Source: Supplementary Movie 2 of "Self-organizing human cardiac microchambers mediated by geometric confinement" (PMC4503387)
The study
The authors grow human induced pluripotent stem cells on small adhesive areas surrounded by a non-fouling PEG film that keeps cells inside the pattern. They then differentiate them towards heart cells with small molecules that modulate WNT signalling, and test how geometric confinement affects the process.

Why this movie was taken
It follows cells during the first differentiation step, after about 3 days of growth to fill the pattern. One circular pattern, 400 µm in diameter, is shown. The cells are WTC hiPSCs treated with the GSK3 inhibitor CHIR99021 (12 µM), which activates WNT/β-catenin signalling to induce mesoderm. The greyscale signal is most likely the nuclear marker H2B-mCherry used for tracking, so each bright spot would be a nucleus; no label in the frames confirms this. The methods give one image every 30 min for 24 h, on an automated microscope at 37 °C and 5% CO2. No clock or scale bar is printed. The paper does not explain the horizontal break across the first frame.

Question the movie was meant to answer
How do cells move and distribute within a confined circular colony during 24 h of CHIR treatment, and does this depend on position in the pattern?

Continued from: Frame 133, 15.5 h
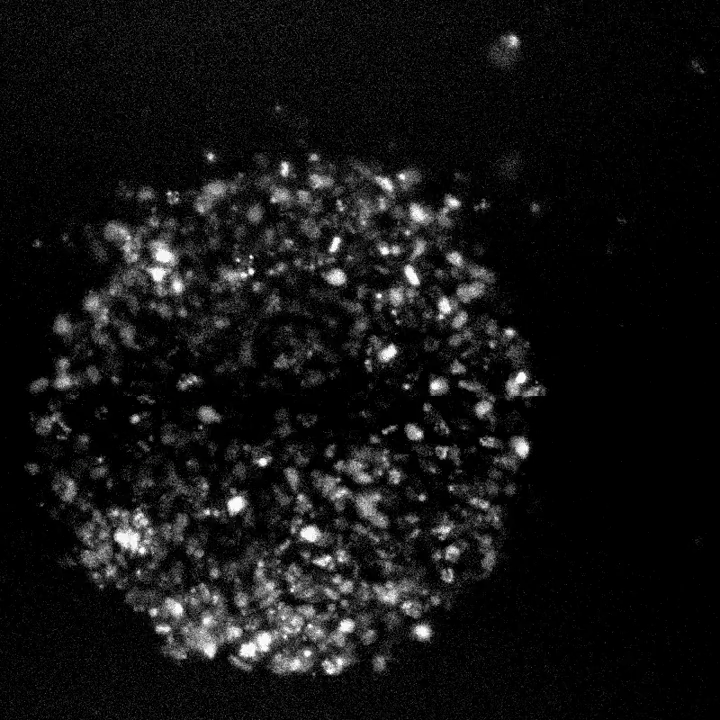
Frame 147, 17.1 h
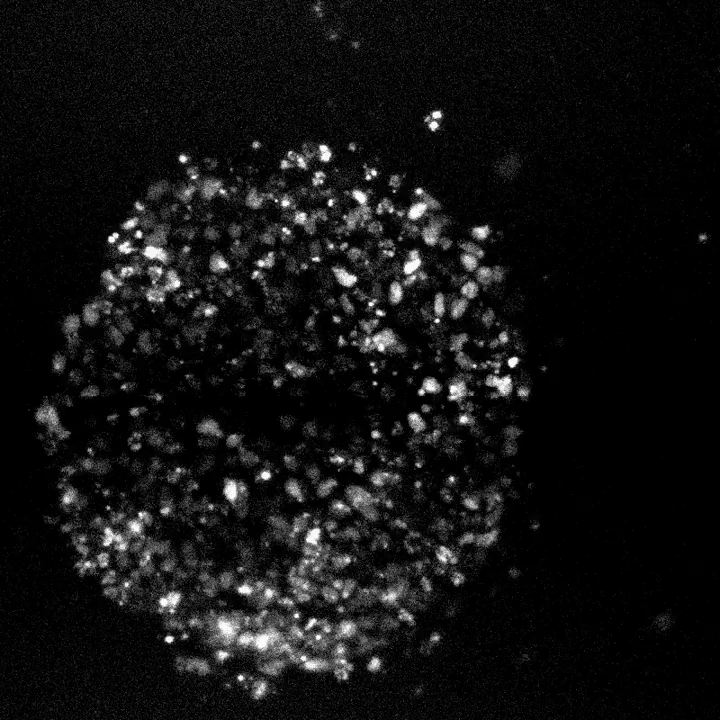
Cells continue to divide and die together within a colony whose sides pull in slightly, by about 2%, while its lower rim becomes ragged. By 16.5 h, clumped bodies project some 15 to 20 µm beyond that rim and remain there, so cells or debris are probably loosening onto PEG; true spreading is less likely.

Right of centre, a compact bright nucleus holds until 16.0 h, then a broader, uneven mass occupies its place, joined by small bright fragments by 17.1 h. This fits apoptotic break-up, though overlapping cells could contribute. Narrow bars below the centre at 16.5 h, gone at 17.1 h, are probably brief metaphase plates. The upper-half bars were lost or rounded by 16.0 h without visible sisters, leaving their outcome open.

Upper-right nuclei stay in place but look distinctly oval once sharp, so focus explains much of that change and weakens elongation as evidence for EMT. The sparse centre persists. Interior nuclei edge outward again by about 3 to 4 µm on average while rim nuclei barely move, a weaker echo of the earlier spreading.

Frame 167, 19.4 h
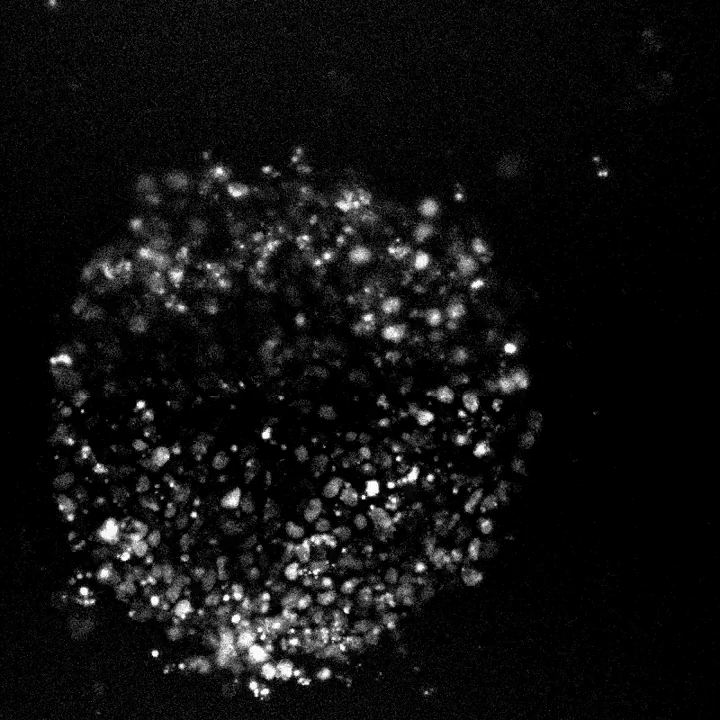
The colony keeps shedding and rearranging cells locally, over a slow, uneven outward drift: about 70% of tracked nuclear patches outside the centre move outward, by only 3 µm on average. One small, bright body below the centre goes the other way, moving steadily inward by about 30 µm while a large nucleus nearby barely shifts, so field drift cannot explain it. It could be a motile cell slipping through loosened packing, or a condensed dying cell carried over the sheet.

At the left rim, a clump loosens, lies outside the edge by 18.3 h and is gone by 19.1 h, fitting detachment onto PEG. Near the centre, a narrow bar at 19.1 h is probably a metaphase plate. Lower down, a ragged chromatin mass compacts but stays condensed to 19.4 h, suggesting delayed mitosis or death.

Right of centre, a compact nucleus persists beside fragments, so I probably mistook overlapping cells for that nucleus breaking up. Sharp focus now resolves crowded lower-rim nuclei against a still sparse centre, supporting uneven distribution but not its cause.

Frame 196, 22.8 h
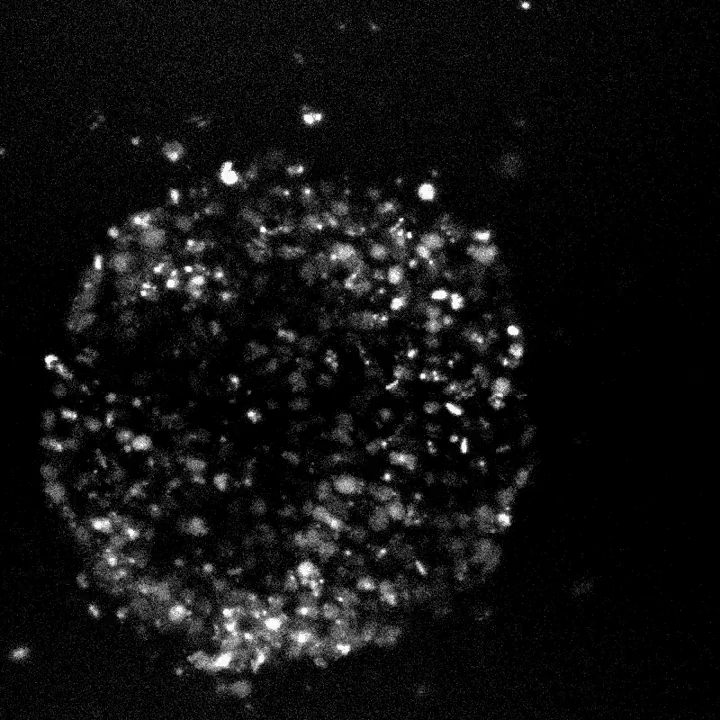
A division can now be followed to two daughters, so mitosis still completes after more than 20 h of CHIR. Below and left of the centre, a large bright nucleus present at 21.2 h is replaced at 21.7 h by two compact, roughly parallel chromatin masses about 20 µm apart, as in late anaphase or telophase. By 22.2 h one has swollen into a round nucleus, and by 22.8 h both have, as expected when daughter chromatin decondenses. Near the centre, a narrow bar at 21.7 and 22.2 h, then only a dim elongated profile, fits another brief metaphase plate.

Nuclei in the outer third drift outward by about 6 µm from 19.4 to 22.8 h, roughly 85% of those tracked, while the centre shows no net movement; this is slower than the earlier spreading. By 22.8 h, when central focus improves, many dim nuclei are resolved there, so part of the apparent sparsity reflects cell depth or weaker H2B signal. The brighter, denser rim persists.

In the upper-left interior, a bright mass gives way to a persistent cluster of small round bodies, probably apoptotic fragments not yet cleared. Bright bodies gather just beyond the upper rim from 21.7 h and stay, consistent with dying cells loosening onto PEG. The small body near the centre drifts inward another 15 µm or so.

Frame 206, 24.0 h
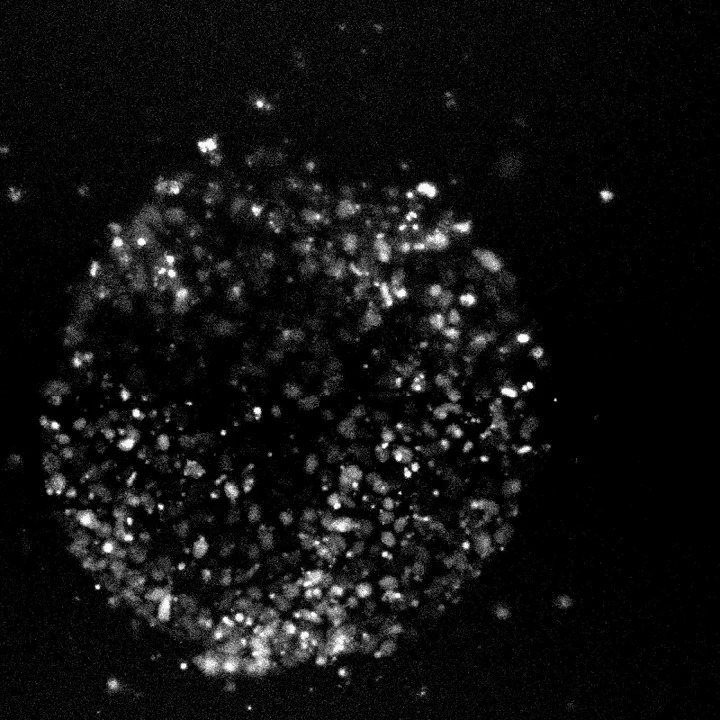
Over the final hour the colony keeps dividing and shedding cells, and treatment ends with its nuclei unevenly distributed and still creeping outward. About three in four tracked nuclear patches outside the centre move outward by 2 µm on average, while the centre shows no net movement. Central nuclear signal remains about half of that nearer the rim. In the lower-right interior, a narrow chromatin bar turns towards upright between 22.8 and 23.4 h and is gone by 24.0 h, fitting a metaphase plate on a rotating spindle; daughters are not identifiable. At the upper rim, a large bright mass splits into round lobes while moving roughly 25 to 30 µm outward, as expected of an apoptotic cell losing attachment. The upper-left cluster thins, so those fragments are probably being cleared or dispersed.

The right margin extends locally by up to about 10 µm while the left holds, possibly rim cells spreading or loosening. The small central body now stays put, so its inward drift was temporary. Sharp focus resolves many oval nuclei below the centre, again showing that depth exaggerated its emptiness, though the lower rim remains densest. Reduced epithelial packing is plausible, but mesodermal EMT remains unmeasured.

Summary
The hiPSC colony is an adherent epithelium confined by adhesive chemistry: integrins hold it to the disc, and PEG offers no grip outside. CHIR99021 inhibits GSK3 and stabilises β-catenin, which should induce mesoderm genes and loosen junctions, although neither is imaged. At 0 h, hundreds of rounded nuclei, presumably H2B-labelled, fill the disc fairly evenly. By 2.8 h bright fragments multiply, consistent with a wave of apoptosis. From about 2.3 to 5.2 h the colony contracts: nuclei away from the centre move inward by some 8 to 10 µm, and the outline narrows by about 8%. After 5.2 h the motion reverses. Between 6.3 and 11.9 h nuclei outside the centre move outward together by about 20 µm in every direction, and the colony regains its starting width. As they move, the centre dims and thins, its signal relative to the rim falling from about 1 at 5.2 h to about 0.5 by 14 h, where it stays. The flow stops from 13.7 to 15.5 h, then resumes as a slow outward drift. Metaphase-like bars recur, and one division is followed to two daughters at 21.7 to 22.8 h, beside continuing death and shedding.

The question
Cells stay largely within the disc but redistribute along its radius: inward first, then outward, ending with a fuller rim and a dimmer centre. Movement depends on position. During the outward phase nuclei outside the central third of the radius moved about 20 µm in 5.6 h, some 3 to 4 µm/h, while those in the centre moved about 6 µm; rim cells slowed first, by 12 to 13.7 h, as central cells kept moving out. Single nuclei vary, and some move inward or along the rim. Outflow and central thinning coincide, so migration or re-spreading probably contributes to the uneven distribution, but local death, division, cell depth and H2B intensity could too. Sharper focus late on reveals dim central nuclei. One colony, without an untreated control, cannot show that CHIR or confinement is the cause.

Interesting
1. Fragments surge within three hours, before mesodermal remodelling is expected. CHIR is cytotoxic to human pluripotent cells, especially in dense cultures (PMC5989659), so toxicity and crowding are likely, with light stress possible. I am fairly confident that death occurs, but not of its cause or rate, because focus alters the count. Live caspase-3/7 reporting with vehicle, dose and unilluminated controls would separate these.

2. The colony contracts, then spreads back over several hours. Other hiPSC colonies retract after CHIR even with caspases blocked (PMC13108843), which favours actomyosin contraction over cell loss; the later outflow could be relaxation, re-adhesion or migration as junctions loosen. I am confident of the reversal, since opposite sides move apart while a fixed speck outside does not, but not of its cause. Live actin and membrane imaging in z-stacks, with and without blebbistatin, would test this.

3. The centre dims while cells flow out of it, then stays dim. I am moderately confident that redistribution contributes, but not that it is the whole cause. Confocal stacks with a DNA dye, Brachyury and E-cadherin staining, and lineage tracking would distinguish thickness, fate, death and migration.

